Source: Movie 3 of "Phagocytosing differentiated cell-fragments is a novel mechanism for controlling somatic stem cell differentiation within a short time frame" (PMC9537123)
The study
The authors incubate stem cells, including human Muse cells (SSEA-3-positive cells sorted from bone marrow mesenchymal stem cells), with fragments of apoptotic differentiated cells, and test how the stem cells interact with the fragments and whether their fate is affected.

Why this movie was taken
It follows living Muse cells together with the fragments. The human Muse cells carry a lentiviral reporter, GATA-4 promoter-mCherry (red: activity of the promoter of GATA-4, a cardiac marker gene). The fragments, called DDCs in the paper, are GFP-labelled (green) and come from neonatal cardiomyocytes of CAG-EGFP mice, killed with etoposide and washed. Fragments from 4 × 10^4 cardiomyocytes were given to 2 × 10^4 Muse cells. Single panel: red and green over a grey transmitted-light image, probably from an IncuCyte live-imaging system (a separate movie shows the confocal version). Frame interval, total duration and scale are not given; many frames are repeats.

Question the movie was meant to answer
How do the Muse cells and the green fragments behave together over time, and does the red reporter signal or the shape of the Muse cells change or stay the same?

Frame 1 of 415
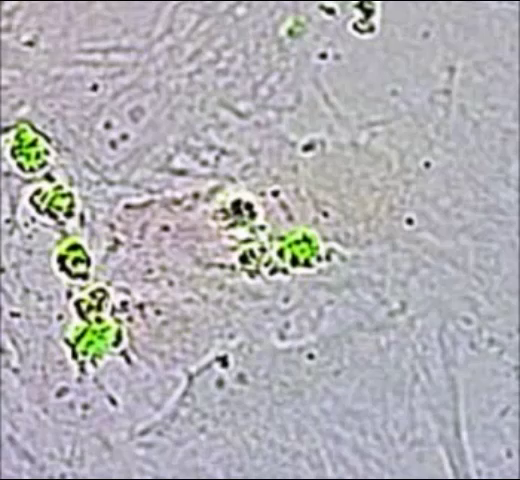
Human Muse cells have been given the remains of mouse heart muscle cells, and the movie tests whether they bind or engulf them and whether this contact alters their fate. In other phagocytic cells, dying material exposes phosphatidylserine, receptors tether it, actin-driven membrane wraps it, and lysosomes acidify and digest the contents. Here GFP marks only cardiomyocyte-derived material, so its movement or loss can trace uptake and breakdown, though bleaching or leakage could also dim it. mCherry reports GATA-4 promoter activity in the Muse cells themselves, with a delay for the protein to be made and mature.

At the start, the Muse cells are spread thin and well attached, with indistinct borders and fine surface striations that are probably stress fibres or membrane folds. The fragments remain compact, granular and refractile, a row of them lying along one side of a broad central cell area and a second cluster sitting over or beside its other side. Their GFP is uneven, strong in some and nearly absent in neighbours, suggesting that some bodies have lost cytoplasmic protein. This flat view cannot separate surface binding from engulfment. The reporter gives at most a faint haze over the central area, so promoter activity appears low, with no strongly expressing cell.

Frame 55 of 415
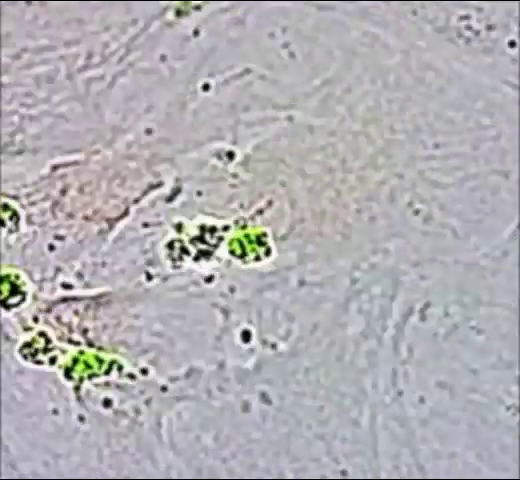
The Muse cells are crawling and remodelling their edges, and the attached fragments are carried and rearranged with them. Movement is modest at first, then quickens in the last third of the interval: most of the row is displaced outward, while its brightest fragment lags and stretches along a cell margin. The other cluster goes from a triangle to a line. These unequal movements argue against stage drift alone and suggest adhesion to moving membrane, with actomyosin traction probably supplying the force, though surface attachment and uptake would look alike here.

The faint reporter haze separates into patches, one ending at a sharp, ridge-like margin, so the broad central area probably contained several overlapping cells, not one as I implied. The haze is not convincingly stronger, and cell spreading or thickness could alter it without new GATA-4 promoter activity. GFP remains concentrated in compact bodies, with no visible spread into Muse cytoplasm, so digestion is not evident yet.

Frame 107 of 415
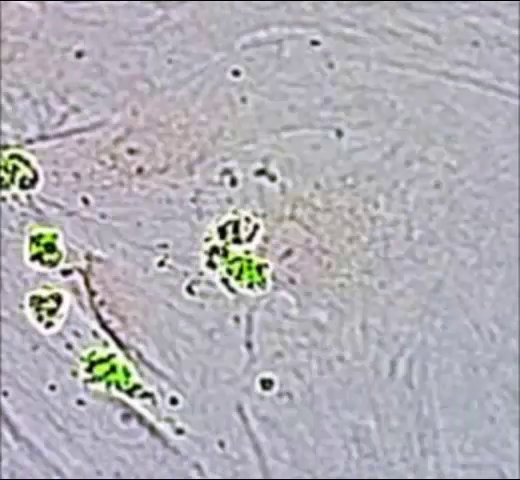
The Muse cell beside the fragment row is reshaping its margin, and the fragments move according to what they hold on to. Its edge straightens, bows into a smooth arc by the middle of the interval, then lengthens into a thick ridge, probably a contractile actomyosin border or a fold where neighbours overlap. The brightest fragment stays aligned along this ridge, while the dim one beside it separates, so adhesion probably differs between them. The rest of the row moves partly back, so the earlier outward shift was not one-way transport.

By the central cluster, thin membrane ridges, probably ruffles, come and go. The cluster tightens, then pivots late, the bright body swinging below its dim partner without being torn away. Ruffling could precede engulfment, but no closure is visible, and GFP stays compact.

Reporter haze persists in three patches, probably thicker central regions of separate cells. It looks stronger early beside the cluster, then fades back, so sustained GATA-4 promoter activation is not supported.

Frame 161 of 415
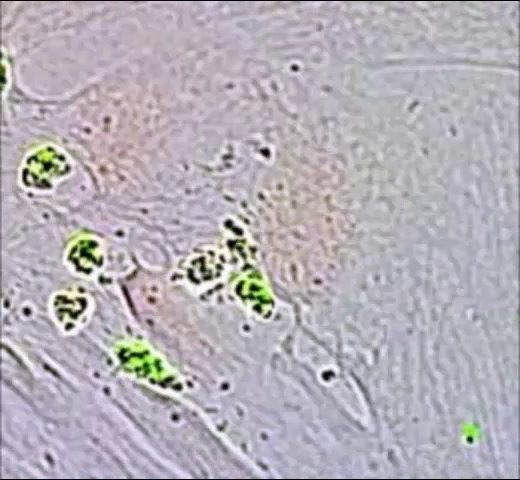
The Muse cells keep pulling on their attached fragments, and adhesion holds the central cluster together while its parts rearrange. It contains at least three bodies, not just the bright and dim pair I described: it opens into a chain, then its dim outer body swings back, folding it into a V. Beside it a Muse cell probably extends a thin, rounded lamella, later replaced by a tapered outline, with no cup visibly closing around a fragment.

The row moves late and quickly toward the central cells, together with the ridge-like margin, which has shortened, while the cluster barely shifts. This fits local membrane retraction better than stage drift.

Reporter haze beside the cluster strengthens early and this time persists, narrowing into an elongated patch. This could be a modest rise in GATA-4 promoter activity, or cytoplasm thickening as the cell contracts. GFP stays compact; the small new GFP body far from the cluster probably drifted in or settled.

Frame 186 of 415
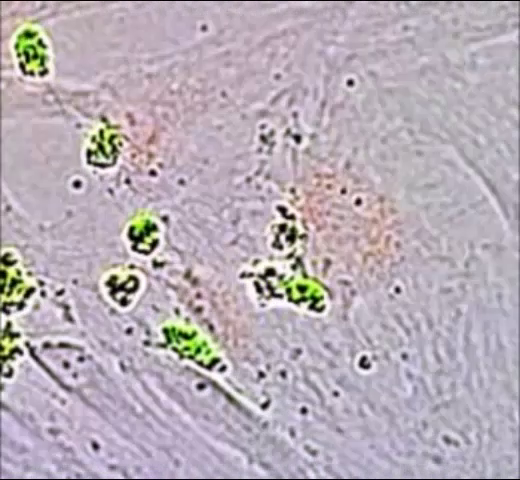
The Muse cells keep remodelling around fragments that stay attached. Most of the shift carrying cells, fragments and reporter haze the same way in the later half is probably movement of the field or the whole layer, and it brings more GFP-bearing fragments into view. Against that shared motion, the bright body in the central cluster turns nearly flat and its dim partner tucks in beside it, so they probably share adhesive membrane or stick to each other.

The ridge-like margin beside the row curls into a hook and then disappears, while the dark granules and haze behind it remain, which suggests an edge that retracted or flattened. The tapered process below the cluster also goes early. The outer haze patch and a row fragment gradually close up, probably as that cell contracts or slides toward it.

The isolated GFP body vanishes early, so it was probably floating or loosely settled. Attached fragments keep compact GFP. Haze by the cluster fluctuates from image to image, too quickly for mCherry turnover, so those swings are probably imaging. Even so, it ends about twice as strong as at the start of the movie, which fits a slow rise in GATA-4 promoter activity beneath the fluctuations.

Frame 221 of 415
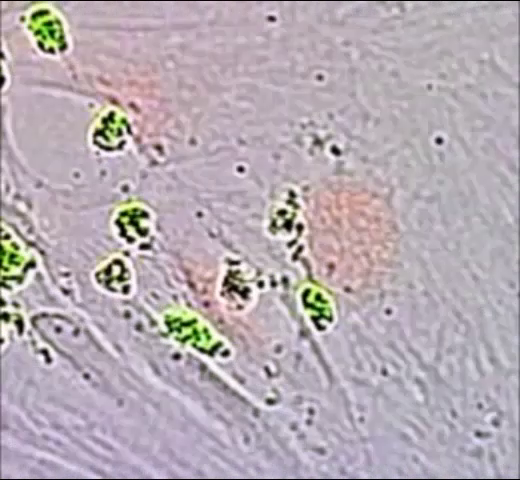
Different Muse cells now seem to be pulling on the central cluster, and its bright and dim bodies come apart. A gap opens early and widens gradually, leaving a string of small granules between them. The dim body ends at the edge of the elongated reporter patch, while the bright one turns upright beside the larger patch, still in line with the upper dim body. They are probably anchored to separate cells or membrane regions, so the close bond I proposed last time was weak. A cell edge or process becomes visible below the bright body late, which could be carrying some of the tension.

The row's bright fragment barely moves on its straight edge, so that attachment is stable. GFP stays compact, with no visible engulfment.

The larger haze patch becomes rounder and better defined, probably as cytoplasm gathers around the cell centre. All the patches brighten, dim and brighten together, which points to imaging variation; a modest rise in GATA-4 promoter activity remains possible.

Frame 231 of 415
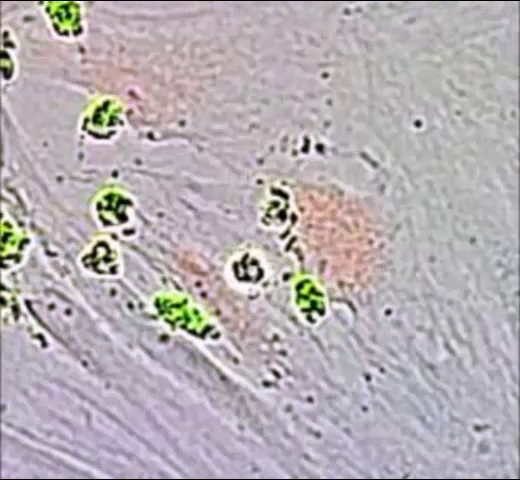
The central cluster is relaxing: the dim body that had been stretched toward the elongated reporter patch lets go and is drawn back toward the bright one. It first changes from a ragged, spread outline to a compact round one, then moves clear of the patch edge, and the gap with its granules shortens. A dead fragment cannot round up actively, so a Muse membrane contact probably released or turned it; the anchorage I proposed there was temporary. Its stronger refractile halo suggests it sits high on the cell surface rather than flattened inside.

The process below the bright body fades at the same time, consistent with lost tension, leaving a short hooked edge beside that body. Small loops, probably ruffles, appear above the largest patch and give way to a thin arched margin.

The row's bright fragment keeps its attachment and compact GFP. Reporter haze tightens into a small oval in the elongated patch, spreads in the outer one, and ends denser in the largest patch. Moving cytoplasm explains the first two. The denser large patch could be further mCherry accumulation, cytoplasm gathering or imaging, since only the last image shows it.

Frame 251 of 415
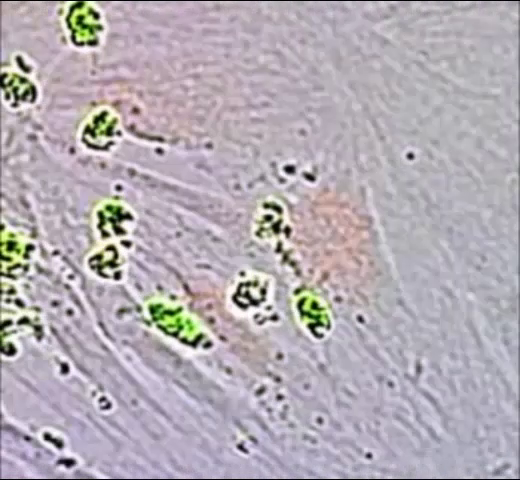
The Muse cells hold the central fragments apart at a nearly constant distance while their own margins keep remodelling, still with no engulfment cup. The dim central body loses its round outline and becomes ragged, with granules beside it, without getting lastingly closer to the bright one. Its rounding was therefore transient and probably reflected turning, so the release I inferred last time need not have been a lasting detachment. The paired row fragments do close their gap, probably drawn together by a shared stretch of membrane.

Thin loops, probably ruffles, form between the outer and largest reporter patches and disappear within the interval. Late on, a long straight edge appears beside the largest patch, probably a neighbouring cell's margin under tension. Small GFP-negative granules line up along other cell edges, either settling there or being carried in.

GFP stays compact. The fragment beside the outer patch dims, recovers and dims again, which fits turning or imaging better than digestion. Reporter haze ends weaker than its peak in the outer and largest patches, but still well above its level at the start of the movie, so earlier accumulation is not reversed.

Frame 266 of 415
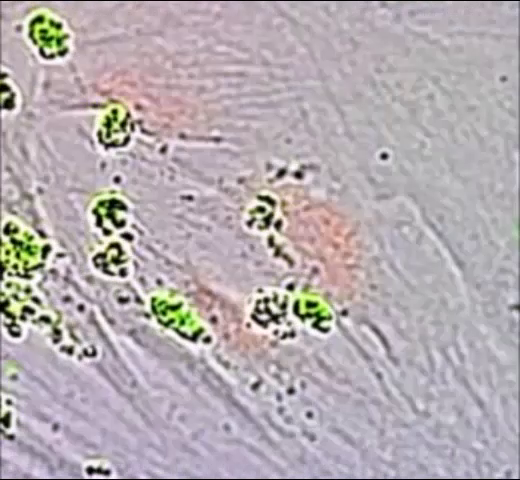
The Muse cells complete the gathering of the central cluster: the dim body closes its gap to the bright one early, and they stay side by side while the bright body tilts over. Cell-surface traction probably brought them together, and renewed adhesion or a shared membrane could hold them, so their earlier separation was reversible.

Movement elsewhere is unequal. The large fragment mass beside the row comes inward while the outermost fragment slides away, so neighbouring cells are probably dragging their own cargo. A thick ridge, probably a fold or retracting margin, appears abruptly by the fragment at the outer patch and is gone by the end. Beyond the largest patch, the straight edge disappears early and a long curved margin forms later, consistent with a cell extending a lamella.

No engulfment cup is visible, and GFP stays compact. The largest reporter patch narrows into a crescent. The large and outer patches brighten, pale and brighten again together, a swing faster than mCherry turnover and probably due to imaging. Their continued strength compared with the start still allows raised GATA-4 promoter activity.

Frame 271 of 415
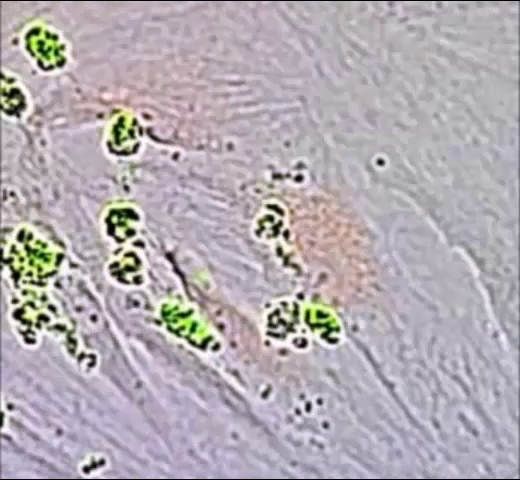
One Muse cell pushes out its free edge, while the abrupt step that carries most of the fragments is mainly a shift of the whole field. Distant cell texture on all sides moves by the same amount and direction as the row and the central cluster, so this step shows no active transport of them. The central bodies stay side by side, consistent with stable adhesion. Only the fragments of the outermost group clearly depart from the shared shift, so they may be carried by a separate cell or be loosely held. Beyond the largest reporter patch, the curved margin lengthens and advances past what the shift explains, consistent with an actin-driven lamella.

A dark ridge appears between the row's bright fragment and the elongated patch, probably a fold or raised edge. Beside it lies a faint, blurred GFP spot without a refractile outline. It could be floating debris or released or internalised material, but one appearance cannot show uptake.

Reporter haze spreads and pales in all three patches, and the crescent broadens again. A single paler image fits changing thickness or imaging and says little about the slower trend in mCherry.

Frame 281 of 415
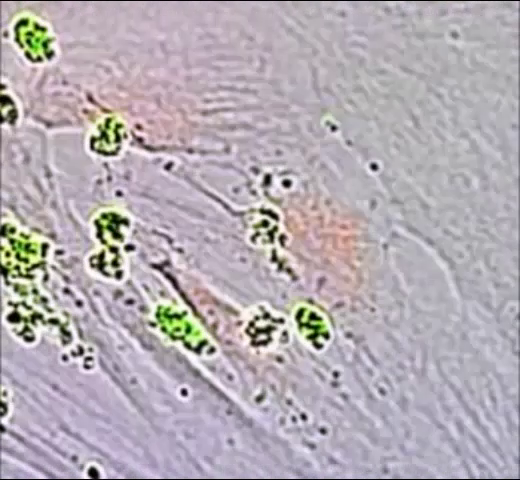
The Muse cells loosen one fragment contact while another cell pulls back its free edge. In the central cluster, the dim body separates from the bright one early, leaving granules between them, and the gap widens as the dim body turns ragged against the elongated reporter patch. The stable adhesion I inferred last time was therefore another temporary contact. Beyond the largest patch, the long curved margin first bends, then draws inward well beyond the late shift shared by the whole field, so that lamella was not a lasting advance.

A long, thin edge appears late between the fragment at the outer patch and the upper dim body, probably a membrane fold or tense cell border. The tail of the large mass straightens, then ends in scattered granules, suggesting mechanical loosening.

The blurred GFP spot vanishes early, favouring floating debris over uptake; other GFP stays compact. Reporter haze strengthens in the largest patch and ends narrower, so cell thickening or a modest rise in GATA-4 promoter activity are both possible.

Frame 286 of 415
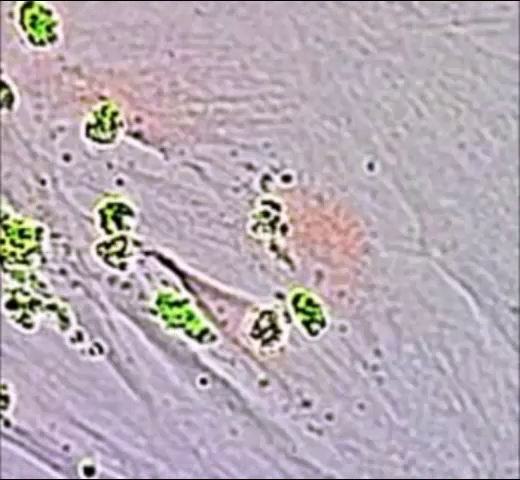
The Muse cell carrying the elongated reporter patch is drawing itself into a narrow, wedge-like shape. Its dark ridge thickens and now reaches the lower of the paired row fragments, and a sharp second edge runs back to the dim central body. Actomyosin contraction or local detachment probably raised these edges. The dim body turns compact and is displaced against the cell layer, away from the second edge, while the row keeps its place and its bright partner shifts only slightly. The wedge is therefore probably dragging it.

All this comes in one step, so the order is unresolved. The thin edge between the outer-patch fragment and the upper dim body is largely gone, suggesting a short-lived fold or tension line. Beyond the largest patch, the free margin straightens but gains no clear ground, so its retraction has not reversed.

GFP stays compact, with no visible cup. Reporter haze gathers into a rounder, stronger largest patch but pales in the elongated one. Redistributed cytoplasm explains that contrast best, though it does not exclude some new mCherry in the largest patch.

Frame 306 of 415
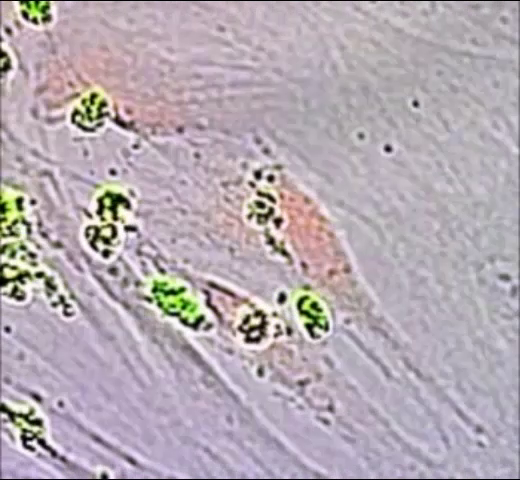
The Muse cell carrying the largest reporter patch is withdrawing its broad lamella and becoming a spindle. Its far free margin is lost early, a sharp border then forms against the patch, and by the end the cell body tapers into a long process running past the central cluster. Actomyosin contraction with polarised adhesion would explain this; in other cells, such narrowing accompanies migration or crowding, so it is not specific to cardiac differentiation.

The wedge-shaped cell also pulls in its tip. Its dark ridge leaves the lower paired fragment, then shortens in steps toward the dim central body, while faint reporter haze appears beyond that body, probably as cytoplasm shifts forward. The dim body stays at the wedge's broad end as the tip retracts, supporting the attachment I proposed, while the row's bright fragment hardly moves relative to the cell layer.

GFP stays compact, with no cup visible. Haze becomes denser in the spindle, with little change in the outer patch, and also appears across the upper dim body. The spindle's area shrinks as its density rises, so contraction concentrating existing mCherry explains much of this gain; a GATA-4 promoter rise could add to it.

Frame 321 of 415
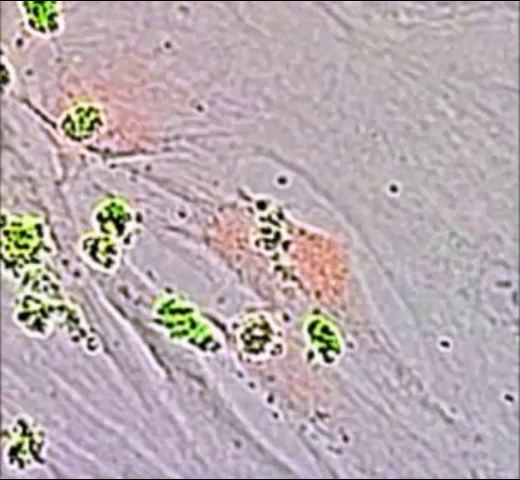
The spindle-shaped Muse cell is spreading again, so the narrowing I described last time was transient and not a lasting change of shape. It first thins further, with denser reporter haze. Then its sharp border softens and its long process fades, and by the end a broad, curved margin lies well outside the haze, probably a flat lamella spread around a thicker cell centre.

The wedge cell's dark ridge first lengthens toward the row, then thins and shrinks to a short strand between the row's bright fragment and the dim central body. Its haze now lies mostly beyond that body, as if the cell's bulk has slid past it, probably by pulling in its rear. Thin loops by the upper dim body, probably ruffles, come and go without closing on a fragment.

GFP stays compact. Haze becomes more concentrated in all three cells, mostly in the last step; even the respreading cell keeps strong signal. A modest GATA-4 promoter rise is therefore more plausible, but so sudden a shared change could also be imaging variation.

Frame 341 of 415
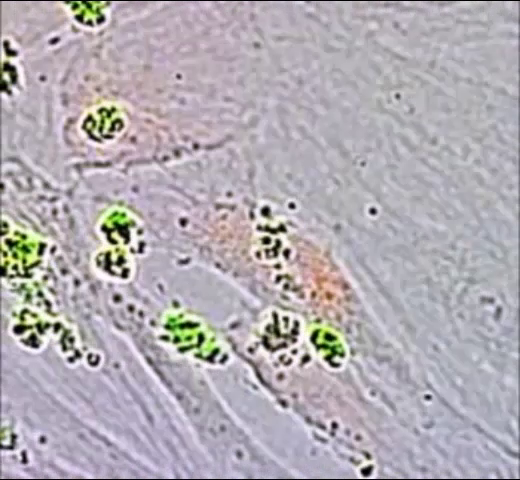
The wedge-shaped Muse cell finishes pulling its bulk past the row and stretches into a spindle, carrying the dim central body toward its bright partner. A smooth gap, probably bare substrate, opens behind it, and its side sharpens into a long, taut edge ending at a refractile granule. The dim body closes in mainly in the last steps, becoming ragged against the bright one and trailing granules, so their contact has re-formed. Traction on shared or neighbouring membrane would explain this.

The cell with the largest reporter patch narrows again, its curved margin now close to the haze, so its respreading was also temporary. The outer-patch cell gathers its lower border into one continuous edge and shifts with its fragment more than the row does. A fragment at the periphery mostly disappears abruptly, probably detaching or being pulled out of view.

A blurred GFP spot appears above the dim body midway and vanishes, so it does not show uptake. Other GFP stays compact. Reporter haze drops back from its last peak but then stays strong until the last image, where it pales together with the tint of cell areas that carry no reporter. That final fade is probably imaging, so a rise in GATA-4 promoter activity remains plausible.

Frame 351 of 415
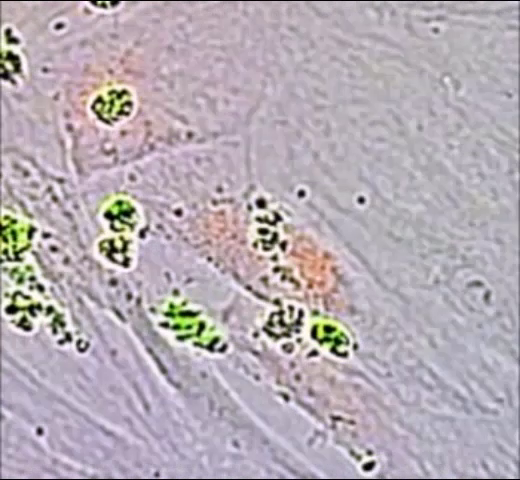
The spindle-shaped Muse cell keeps hold of its cargo while the gap behind it begins to close. The smooth area shrinks in steps, mostly early and again at the end, with its border sharpening toward the dim central body. Membrane probably spreads back in, so that opening was temporary. The bright body tilts toward horizontal yet stays against its dim partner, suggesting a flexible contact that lets it turn without detaching.

The outer-patch cell loses its dark lower ridge in the first step, leaving a thin pale border, while an upright side margin becomes sharp. The continuous edge I described last time was therefore another short-lived fold or contractile border. Beyond the largest patch, a margin lies farther from the haze, consistent with renewed spreading.

Attached GFP stays compact, without a visible cup. Reporter haze returns abruptly to its earlier strength in several cells, concentrating around the outer fragment, and then pales only slightly. The sudden step is probably imaging recovering, but the level it returns to is several times that at the start of the movie in the largest patch, as expected from accumulated mCherry.

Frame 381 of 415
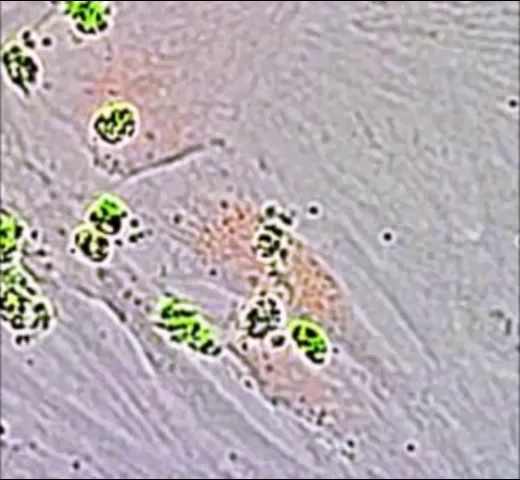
The Muse cells finish closing the gap behind the spindle-shaped cell: membrane covers most of the smooth area within the first two steps, and fine striations then cross it. This supports respreading, although the frames do not show which cell filled it.

Along the spindle cell, a dark margin develops from the row's bright fragment and becomes a long ridge, then thins in the last step, when the refractile granule at its far end is also lost. Contraction followed by local release would explain this. The dim central body moves toward the row while the bright one turns steeper and separates slightly, so their contact is looser than I proposed.

The outer-patch cell re-forms its lower ridge late as its upright border fades, so these edges are repeatedly remodelled. Fragments stay compact and GFP-positive, with no engulfment cup visible.

Reporter haze remains strong through the middle, dips around the central cluster late and partly recovers, and spreads beyond the outer fragment. It never returns to the faint level of the opening frames, even as cells spread, so mCherry has probably accumulated; GATA-4 promoter activity is the likely source, though not the only possible one.

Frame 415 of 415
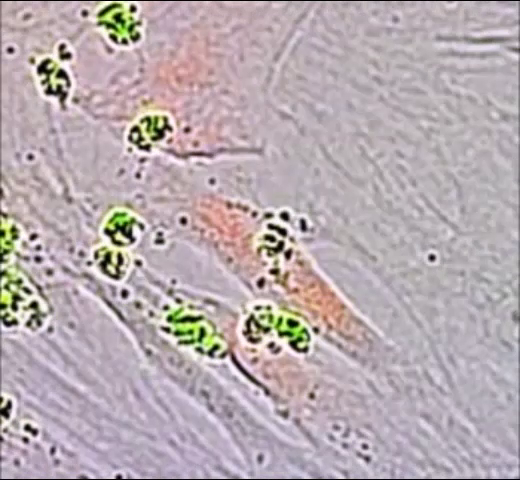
The Muse cell under the upper dim body pulls itself into a slender spindle. Its reporter haze, patchy on both sides of that body, becomes one continuous band with a bright, sharp border that forms midway and lengthens, so these patches probably belong to one cell. Actomyosin contraction would explain this, and the smooth area facing the row reopens as its near side draws in, so the closure I described last time was temporary.

The bright central body swings toward horizontal and presses against its dim partner late, renewing their contact. A dark ridge thickens from the row's bright fragment, while the outer-patch cell's lower ridge turns and approaches its fragment.

Haze ends strongest in the spindle and also gains in the outer patch. Narrowing concentrates existing mCherry, but over the movie the summed haze has risen as well as its density, while reporter-free areas have not changed, so increased GATA-4 promoter activity is the best-supported explanation. Over the movie, Muse cells hold and move GFP-bearing fragments while changing shape reversibly, and the bright central body loses part of its GFP. Uptake, digestion and a cardiac fate change are not demonstrated here.

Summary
Muse cells adhere to dead cardiomyocyte fragments and move them as they spread and contract, although several abrupt joint steps (such as 266 to 271) are shifts of the whole field. Actomyosin traction probably supplies the force for the rest. At frame 1 the cells are flat, with indistinct borders and only faint GATA-4 promoter-mCherry haze. By 107 the haze forms three patches, probably separate cells, beside GFP-bearing fragments. It strengthens most between about 107 and 231, then more slowly to the end. From 186 to 271 folds and lamellae come and go, and the bright and dim central bodies separate and rejoin; they part again by 281 and meet again by 341. Between 281 and 321 one cell narrows to a spindle and respreads, while a wedge-shaped cell slides past the fragment row. By 415 two reporter-bearing cells lie as parallel, elongated bodies, the slender one strongest, and a smooth gap beside it has closed and reopened. Many fragments remain compact and GFP-positive to the end, and no engulfment cup is seen closing.

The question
The movie answers this partly. Muse cells and fragments stay in close contact (186, 271, 321, 415), but this flat view cannot separate surface binding from uptake, and digestion is not shown. The reporter does change. Despite image-to-image swings such as the brief fade at 341, the summed haze rises two- to fourfold from the first frames to the last, in uncalibrated display units, while cell areas without haze stay flat. Because the total rises and not only the density, narrowing alone does not explain it; it mainly adds to the late brightness of the spindle (306, 415). Increased GATA-4 promoter activity is the most plausible cause, and other work on Muse cells reports lineage markers within 15 h to several days of phagocytosis (PMC11983611). Without a fragment-free control the movie cannot show that the fragments cause it. Cell shape changes repeatedly and mostly reversibly; the final elongation (415) may not last, and no cardiac structure or beating is visible.

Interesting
All three reporter-bearing cells lie against fragments, yet the large fragment mass beside the row has little haze around it (271, 321, 415). Contact may be insufficient, or responsiveness, cell identity or reporter delivery may vary. Confidence is moderate for the pattern and low for the cause. Single-cell tracking with a constitutive second reporter and fragment-free wells would test it.

GFP stays compact in long-lived fragments (1 to 415), but the bright central body loses about 40% of its displayed GFP after frame 51, while the row's bright fragment loses much less. Bleaching should affect both alike, so turning, leakage or slow digestion may differ between them. Confidence is high for persistence, moderate for the unequal loss and low for location. A pH-sensitive dye on the fragments, a surface quench and confocal sections would separate these.

The bright and dim central bodies part and rejoin repeatedly, and the bright one turns while staying attached (271, 321, 415). Flexible tethers to separate cells or membrane regions could allow this. Confidence is moderate for the reversible contact and low for the tethers. Membrane and actin labels, with annexin V masking or myosin inhibition, would test them.

